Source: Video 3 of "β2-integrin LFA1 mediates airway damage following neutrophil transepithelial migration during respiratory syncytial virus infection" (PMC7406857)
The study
The authors grow primary human nasal airway epithelial cells at an air-liquid interface on the underside of porous membrane inserts until they differentiate into ciliated epithelium, infect them with RSV, add neutrophils purified from adult blood to the basolateral side, and study migration across the epithelium and its consequences for the cells and the virus.

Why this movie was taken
To follow infected epithelium over time after neutrophils are added. The recombinant RSV A2 strain makes epithelial cells containing replicating virus express GFP (green). Neutrophils were labelled with a red-orange dye, shown red in the related figure; no red is obvious in the first and last frames. The grey image appears to be transmitted light. Single panel; the printed clock runs from 0 to 3 h, 91 frames, so about 2 min apart. Scale bar 20 µm. The colour bar marked "Time" is not explained. The infection time for this film is not stated (24 or 72 h were used in the study).

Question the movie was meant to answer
What happens, if anything, to a GFP-positive infected cell and its surroundings during the hours after neutrophils are added?

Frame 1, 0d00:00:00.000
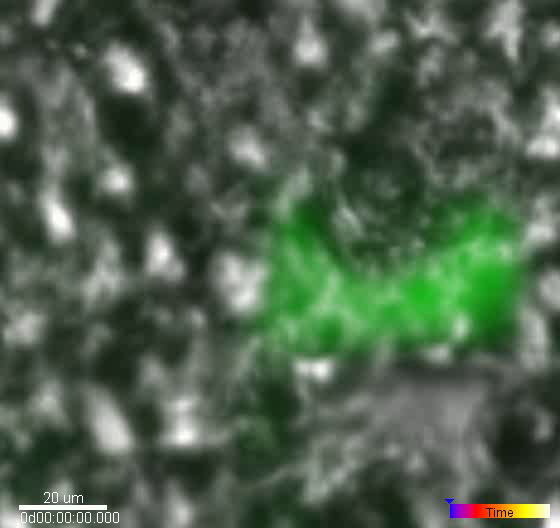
This is a living human airway lining: ciliated cells beat mucus along the apical surface, secretory cells make that mucus, and basal cells beneath renew both, all sealed by junctions. In other work on differentiated airway cultures, RSV mainly infects ciliated cells from the apical side and buds back out there. GFP is made along with the viral genes, so it marks cells in which the virus is replicating; it does not measure released virus. Infected epithelium also secretes chemokines such as CXCL8, which draw neutrophils from the basolateral side, between epithelial cells, toward the lumen. The film asks whether their arrival changes an infected cell's attachment, shape or survival.

At time zero, infection is focal. Strong GFP fills a crescent almost 60 µm wide, while most of the surrounding epithelium has little or none, apart from faint patches nearby. Airway cells are usually about 10 µm across, so this is probably several adjoining infected cells, or possibly fused or spread ones; no borders resolve it. The crescent curves around a rounded, granular, GFP-poor area, which could be neighbouring cells or a bulge in the epithelium. The GFP signal is continuous, with no obvious fragmentation. No labelled neutrophil is evident, so contact cannot be judged, and the bright unlabelled spots cannot be identified as neutrophils.

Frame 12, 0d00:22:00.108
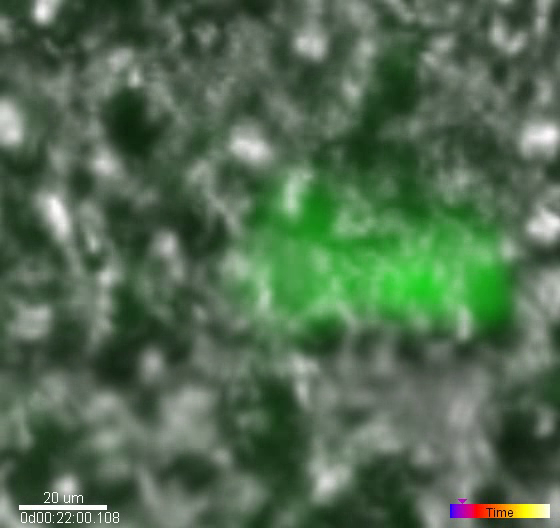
The infected patch changes shape early but keeps its GFP. Between about 6 and 10 min its concave side fills in by roughly 9 µm, turning the crescent into a blunt block, while the rounded, granular area it curved around flattens and loses its outline. That is too fast for a newly infected cell to make and mature GFP, and the patch's total GFP does not rise, so existing GFP-containing cytoplasm has probably moved into view. The rounded area now looks less like a group of fixed neighbours and more like a temporary bulge or loosely attached body that relaxed or moved aside. The infected cells may have spread into that space through cytoskeletal or tension changes, although a tilt or focus shift could contribute, since nearby unlabelled structures blur too.

From 10 to 22 min the change is slower: the same side creeps out a few micrometres further, the opposite edge draws in slightly and GFP becomes a little more concentrated toward one end. At 22 min itself GFP brightens over the whole field, infected or not, so that jump is an exposure effect and not new expression. The patch stays continuous, with no obvious rupture or detachment. No labelled neutrophil is evident, so this remodelling cannot be attributed to one.

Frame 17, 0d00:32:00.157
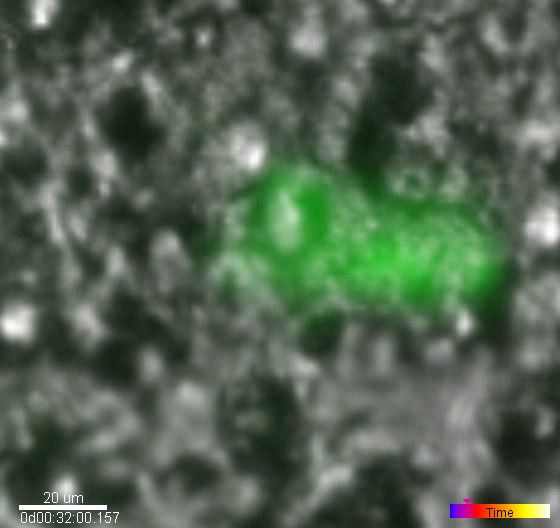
The infected patch is now drawing together and rounding, while its GFP persists. Its blunt, angular outline becomes a smoother two-lobed body over about 10 min. The edge that had begun to draw in withdraws a few more micrometres, rounding off a corner, as the opposite side bulges outward. Adjacent landmarks largely hold position, so this is not simple drift of the field. With one side retreating as the other advances, the cells are probably shifting or rounding rather than only spreading, as I suggested earlier. Cortical actomyosin tension and loosening adhesions could do this, as in cells preparing to be shed, but no detachment is visible.

In one lobe, a bright streak broadens by about 26–28 min into a pale oval, roughly 7 by 14 µm, bordered by GFP. It could be a vacuole, a nucleus, a surface fold or an overlying cell; without neutrophil label, it cannot be called an engulfed or attacking neutrophil. The retained GFP argues against gross membrane rupture.

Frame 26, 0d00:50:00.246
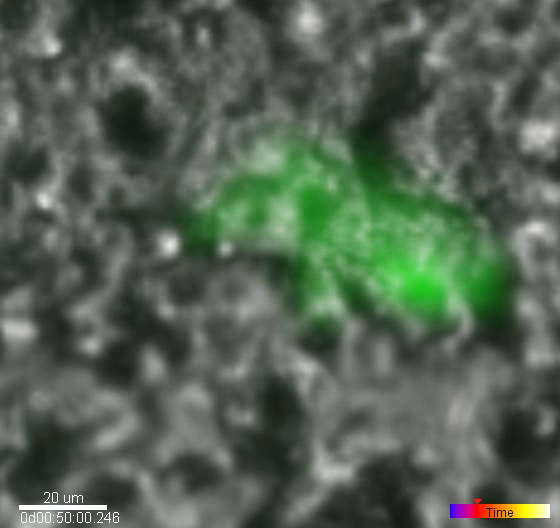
The infected patch stops rounding and becomes angular and branched, keeping its GFP, as the epithelium beside it pulls back. Until about 40 min it holds nearly still. Then a sharp boundary appears beneath the lobe containing the pale oval, and by 50 min it has retreated about 10 µm, taking the GFP with it. The ground it leaves is smoother and stops changing from minute to minute, and it joins motionless ground further out on that side. Living epithelium keeps shifting, so this is probably porous membrane, or an immobile basal layer, exposed as a free margin of the sheet withdraws. A companion film from the same study shows epithelial margins drawing back from similar blotchy ground.

The same lobe extends an arm several micrometres sideways, and a cleft isolates a short projection from the main body, as expected if cells retract around remaining attachments. This weakens my suggestion of steady rounding before shedding. GFP also gathers into a compact region at the opposite end, probably through redistribution or local thickening, since the patch's total hardly changes. The pale oval loses definition without a visible exit, and no labelled neutrophil is evident, so what loosens the sheet is unknown.

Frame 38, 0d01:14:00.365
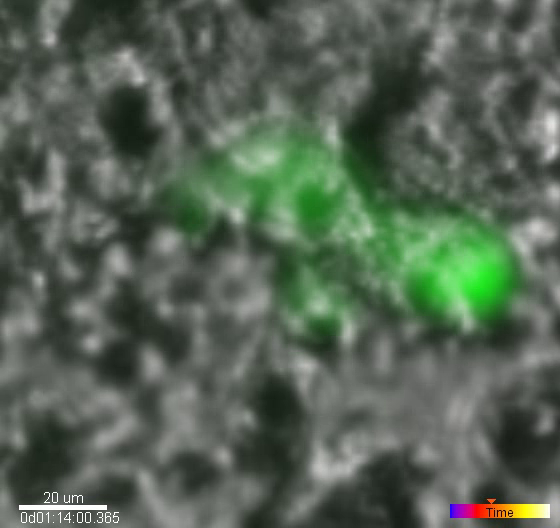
The infected patch is separating into unequal parts as its GFP-containing cytoplasm gathers into a rounded body at one end. At 50 min this end held two GFP-rich regions on either side of a pale notch. They merge by about 1 h 2 min, and the brightest point shifts more than 10 µm toward the outer edge. By 1 h 14 min a smooth body about 25 µm across is joined to the rest by a thinner, dimmer bridge. The short projection has become a faint, nearly isolated island.

This revives the rounding I had played down, but only locally. Cortical actomyosin contraction with loss of adhesion could draw cytoplasm into a thicker mass, brightening GFP without new synthesis; a rise toward the focal plane could add to that. The body is large for one columnar cell, so it may be a spread cell rounding up, several cells or a syncytium. Its retained GFP argues against lysis, and it remains attached in view. No labelled neutrophil is evident, so the trigger is unknown.

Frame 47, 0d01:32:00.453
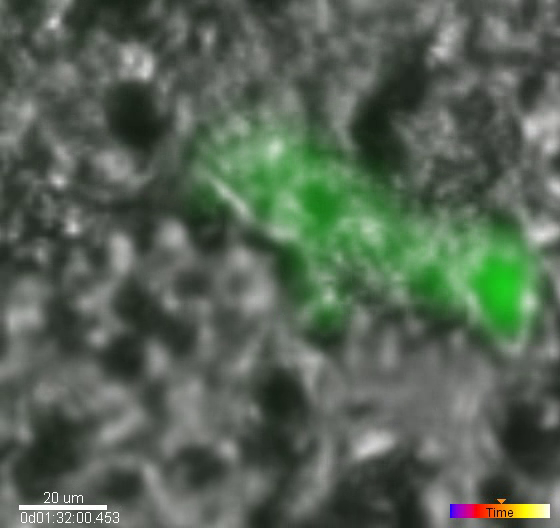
The infected patch is sorting into a compact, strongly GFP-positive body and a dimmer sheet, rather than pinching in two. Mostly by 1 h 24 min, the 25 µm rounded body resolves into a bright core about 11 by 19 µm with a pale rim, while its outer edge advances a few micrometres. The dim bridge broadens instead of thinning, so my reading of separation was premature.

The step in brightness does not settle whether a membrane divides the patch. Free GFP evens out across one cell within seconds, so cells with different GFP loads would explain it, but so would one connected cytoplasm that is thicker where it has rounded up. The patch's total GFP has fallen only slowly while the rounded end gained and the sheet lost, which fits material drawn toward that end. On the other side, the arm withdraws several micrometres and a straight margin forms where the sheet meets the motionless ground, probably the free edge of retracting epithelium pulled taut by cortical actomyosin.

The core's peak dims by 1 h 32 min, but its summed GFP falls much less, so spreading out or a small change in its height explains this better than leakage. It remains intact and attached in view, with no labelled neutrophil evident.

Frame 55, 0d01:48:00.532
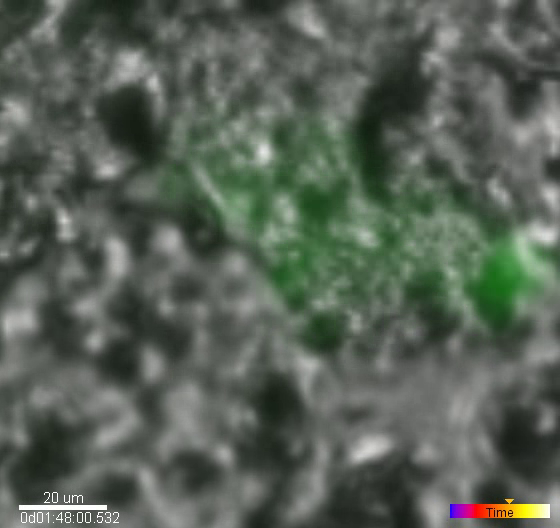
The infected patch holds its GFP for about 1 h 45 min, then starts to lose it from both of its regions. The compact body's peak recovers at 1 h 34 min, then falls again, but what it loses appears in the sheet: the patch's total stays within about 3% to 1 h 44 min, so cytoplasm is still being shifted, not leaked. Over the same minutes the compact body's outer edge pushes out and draws back, suggesting a mobile, still-tethered cell, and the sheet creeps into the hollow beside the short projection.

The real loss follows. About 10% of the GFP has gone by 1 h 46 min and over 40% by 1 h 48 min. The compact body lags at first, but by 1 h 48 min it has lost nearly the same fraction as the sheet; it looks brighter only because it held more. As GFP fades, the sheet's granular texture shows through. Spreading would thin the signal but keep the total, so membrane permeabilisation, with soluble GFP escaping, is now the best explanation. The motionless ground nearby stays equally sharp and the faint haze of GFP elsewhere does not drop, arguing against focus or illumination. This is probably the start of cell death, but no fragmentation, detachment or labelled neutrophil is evident.

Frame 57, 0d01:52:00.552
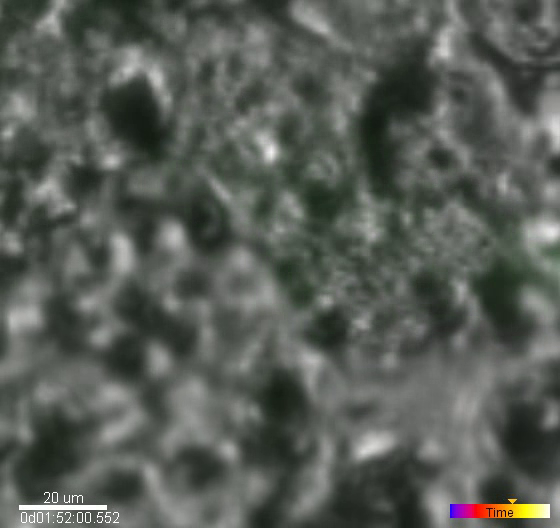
The infected patch loses almost all its remaining GFP within 4 min while its cell bodies stay in place, which fits membrane permeabilisation. Of the GFP it held at 1 h 44 min, about a quarter is left at 1 h 50 min and a tenth at 1 h 52 min, mainly as faint traces at the compact body's outer side; the signal halves roughly every 1.5 min. The sheet's coarse granules and the compact body's dark outline persist, so neither spreading nor departure of the cells can explain the loss. Soluble GFP can probably escape a ruptured cell within minutes, leaving organelles and cytoskeleton behind as a ghost; stopping viral gene expression would not remove a stable protein this fast.

The sheet and the compact body empty at almost the same fractional rate, so a membrane separating them is not needed: they may share cytoplasm, or be neighbouring cells rupturing together. A general focus or illumination change is unlikely, because the motionless ground beside the patch stays as sharp as before and the faint GFP haze over the rest of the field barely falls. Lasting loss is still needed to support death. No labelled neutrophil is evident, leaving the trigger unknown.

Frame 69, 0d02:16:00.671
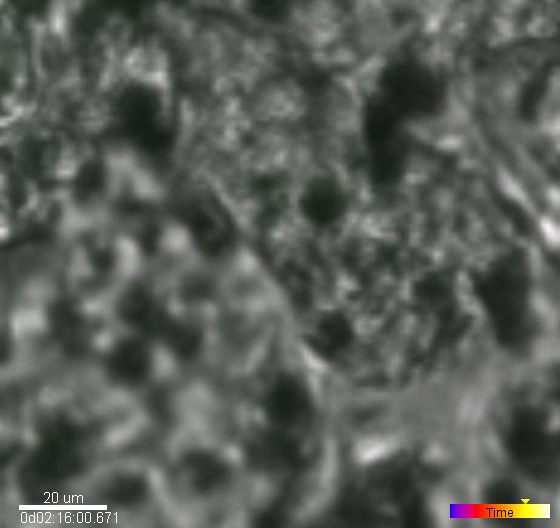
The infected patch does not regain its GFP, so the loss now looks lasting and cell death by membrane permeabilisation is better supported. The last clear signal, beside a refractile spot at the compact body's outer side, is gone by about 2 h, and 16 min later nothing has returned. The compact body's dark outline even sharpens and the motionless ground stays in focus, so defocus is unlikely. The granular remains stay in place, fitting ghosts that have leaked soluble protein but not been shed.

Within the former sheet, a dark oval about 8 by 10 µm stands out more sharply by 2 h 8 min. It is not new: it has sat at this spot, filled with GFP, since about half an hour into the film, so it is probably a nucleus or cell body of the infected patch, unmasked as its surroundings cleared. It has lost about 95% of its GFP with the rest, and its remaining trace could be protein trapped or bound in a ghost.

The tissue beyond the compact body reorganises too: a ringed structure is lost from view and elongated parallel bands appear by 2 h 16 min. The sheet may be stretching there as it pulls back, or mucus or folds may be shifting. No labelled neutrophil is evident.

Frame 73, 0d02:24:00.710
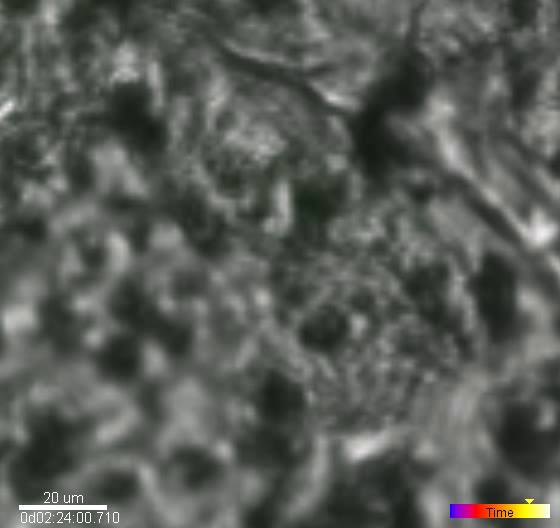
The epithelium around the GFP-depleted patch is redistributing tension, probably as its margins loosen and re-form. The straight margin flanking the former sheet blurs by 2 h 18 min and then breaks up, while on the opposite side of the sheet a dark, curved line sharpens by 2 h 20 min. The elongated bands lengthen toward the same dark landmark, so taut edges or folds now converge there. Loss of load-bearing cells could let the sheet buckle and re-tension, although mucus strands or a local height change could look similar. All dark landmarks, with the motionless ground, share a drift of about 2 µm, so that displacement is not migration.

The granular remains extend several micrometres over ground that had been smooth and still, suggesting that debris or slack tissue is slumping outward, rather than clean shedding. The dark oval loses its round outline but keeps its trace of GFP, so it is being deformed or overlain, not cleared. Bulk GFP still has not returned, and no labelled neutrophil is evident.

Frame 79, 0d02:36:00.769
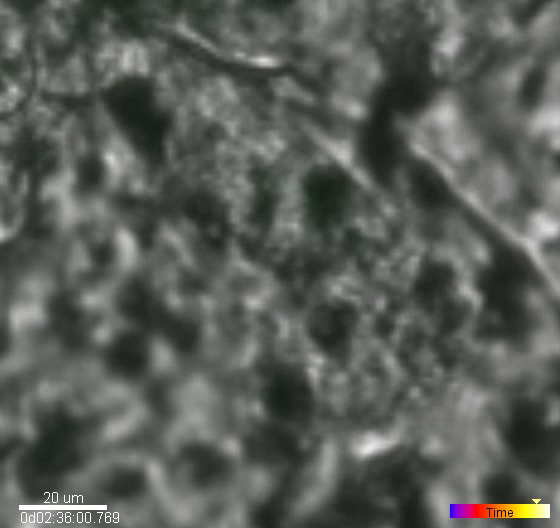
The epithelium on the far side of the depleted patch is now probably withdrawing toward it behind a taut margin. The bands I described as lengthening merge by about 2 h 30 min into one straight ridge, which moves about 5 µm toward the patch by 2 h 36 min. The ground it leaves turns smooth and blotchy, like the motionless ground that appeared on the other side earlier, so the ridge is probably a free edge or strand of the sheet rather than a fold within it. Dark recesses open along its near side, and by 2 h 36 min a second line, roughly parallel, appears next to the dark oval. Actomyosin tension in a sheet that has lost adhesion could do this, though mucus strands could look similar. The older motionless ground keeps its focus, so a general focus change is not the cause.

The dark oval regains a compact outline, about 10 by 12 µm, with its trace of GFP. I therefore gave too much weight to its earlier loss of outline. The pale stripe beside it breaks into granules and the surrounding texture coarsens, fitting disintegrating ghosts. Bulk GFP stays absent, supporting lasting loss, and no labelled neutrophil is evident.

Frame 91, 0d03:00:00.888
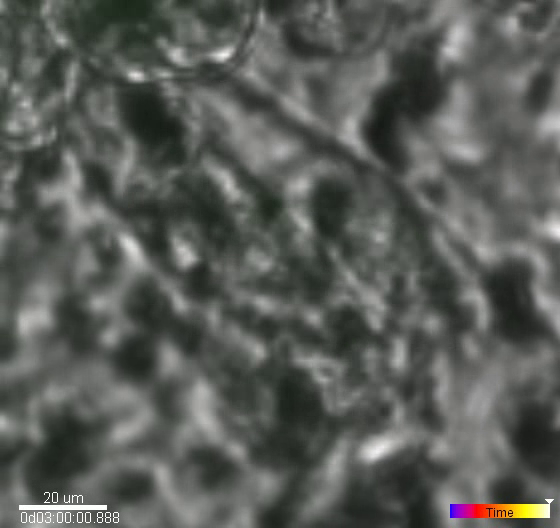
Epithelium beside the depleted patch is drawing up into a rounded mass while the ground around it is laid bare. The curved line I read as a fold becomes, from about 2 h 40 min, the lower border of a smooth, bulging body. By 3 h this body is about 48 µm across, holds faint, uneven GFP and partly lies outside the field. Its GFP is far weaker than the patch once was. At that size it is probably the rolled or rounded margin of retracting epithelium, or a detaching cell cluster; a swollen syncytium or fluid-filled blister could look similar.

The taut ridge running from its margin moves about another 6 µm toward the former patch, and most of the ground behind it becomes motionless, as expected if a free edge is retreating over exposed membrane. In a companion film from the same study, epithelium pulls back behind similar curved margins. A second line forms across the former patch, and the granular remains align into strands. A dark landmark near the body shifts about 3 µm while most others move about 2 µm, so local deformation is slight there.

The dark oval elongates, rounds again, then loses most of its GFP trace, which makes survival less likely. The patch's bulk GFP, absent for about an hour, supports lytic death, but without visible labelled neutrophils or a neutrophil-free comparison the film cannot assign its cause.

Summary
The airway epithelium is a sealed sheet of ciliated, secretory and basal cells. RSV-infected cells make GFP along with viral proteins, so bright cytoplasm marks intact cells with replicating virus. At 0 h, an infected patch about 60 µm wide, probably several cells or a syncytium, held strong GFP. For about 100 min it kept most of that GFP while changing shape: it filled in its concave side by about 10 min, branched by 50 min, and gathered into a rounded body at 1 h 14 min, then a compact body beside a dimmer sheet. Meanwhile the tissue on one side withdrew, leaving motionless ground that is probably bare membrane and reached the patch by 50 min. Actomyosin tension and loosening adhesions probably drove both.

After 1 h 44 min the sheet and compact body emptied almost together, halving about every 1.5 min at the fastest; a tenth of the GFP remained at 1 h 52 min. Bulk GFP never returned, while granular remains and dark cell outlines persisted, which fits membrane rupture and leakage. From about 2 h 30 min a taut margin moved toward the patch from the far side, baring more ground, and by 3 h a rounded mass with faint GFP stood beside the former patch.

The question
Partly answered. The infected patch remodels at the edge of a retracting sheet, then abruptly loses its GFP and leaves granular remains. The 0 and 50 min frames show retained GFP, a changing shape and the margin drawing back; 1 h 48 min shows the loss under way; 2 h 16 min and 3 h show that it lasts and that the sheet keeps withdrawing. Lytic death is the best reading: nearby ground stayed in focus and background GFP held steady through the loss. Without a permeability marker it is not proven. Clean shedding of the patch was not seen. With no labelled neutrophil evident and no neutrophil-free film, a neutrophil role cannot be judged here. In related cultures, a GFP-positive cell disappeared during neutrophil migration and gaps were larger in infected than mock-infected layers after it [PMC11334017]. Virus release or clearance cannot be read from GFP loss.

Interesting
First, the sheet and the compact body lose GFP at nearly the same fractional rate, although one was much brighter. This could mean shared cytoplasm that was simply thicker in the compact body, or neighbouring cells rupturing together. My confidence in the timing is high, in the cause low. A membrane marker, a cell-impermeant DNA dye and faster z-stacks would test it; photobleaching GFP before the loss would show whether cytoplasm is shared.

Second, the patch contracts and branches for over an hour before losing GFP, while its total changes little and GFP shifts toward one end. This could be failed extrusion, or tension that contributes to rupture. I am confident in the shape change, less so in the cause. An actin reporter and myosin inhibition, with and without neutrophils, would help.

Third, motionless ground spreads from one side before the GFP loss and from the other after it, so sheet retraction begins before the patch dies and cannot be only its consequence. I am confident that the ground stops moving, moderately so that it is bare membrane. Three-dimensional imaging with junction and membrane-pore markers would check this; mock-infected and neutrophil-free films would show what starts it.

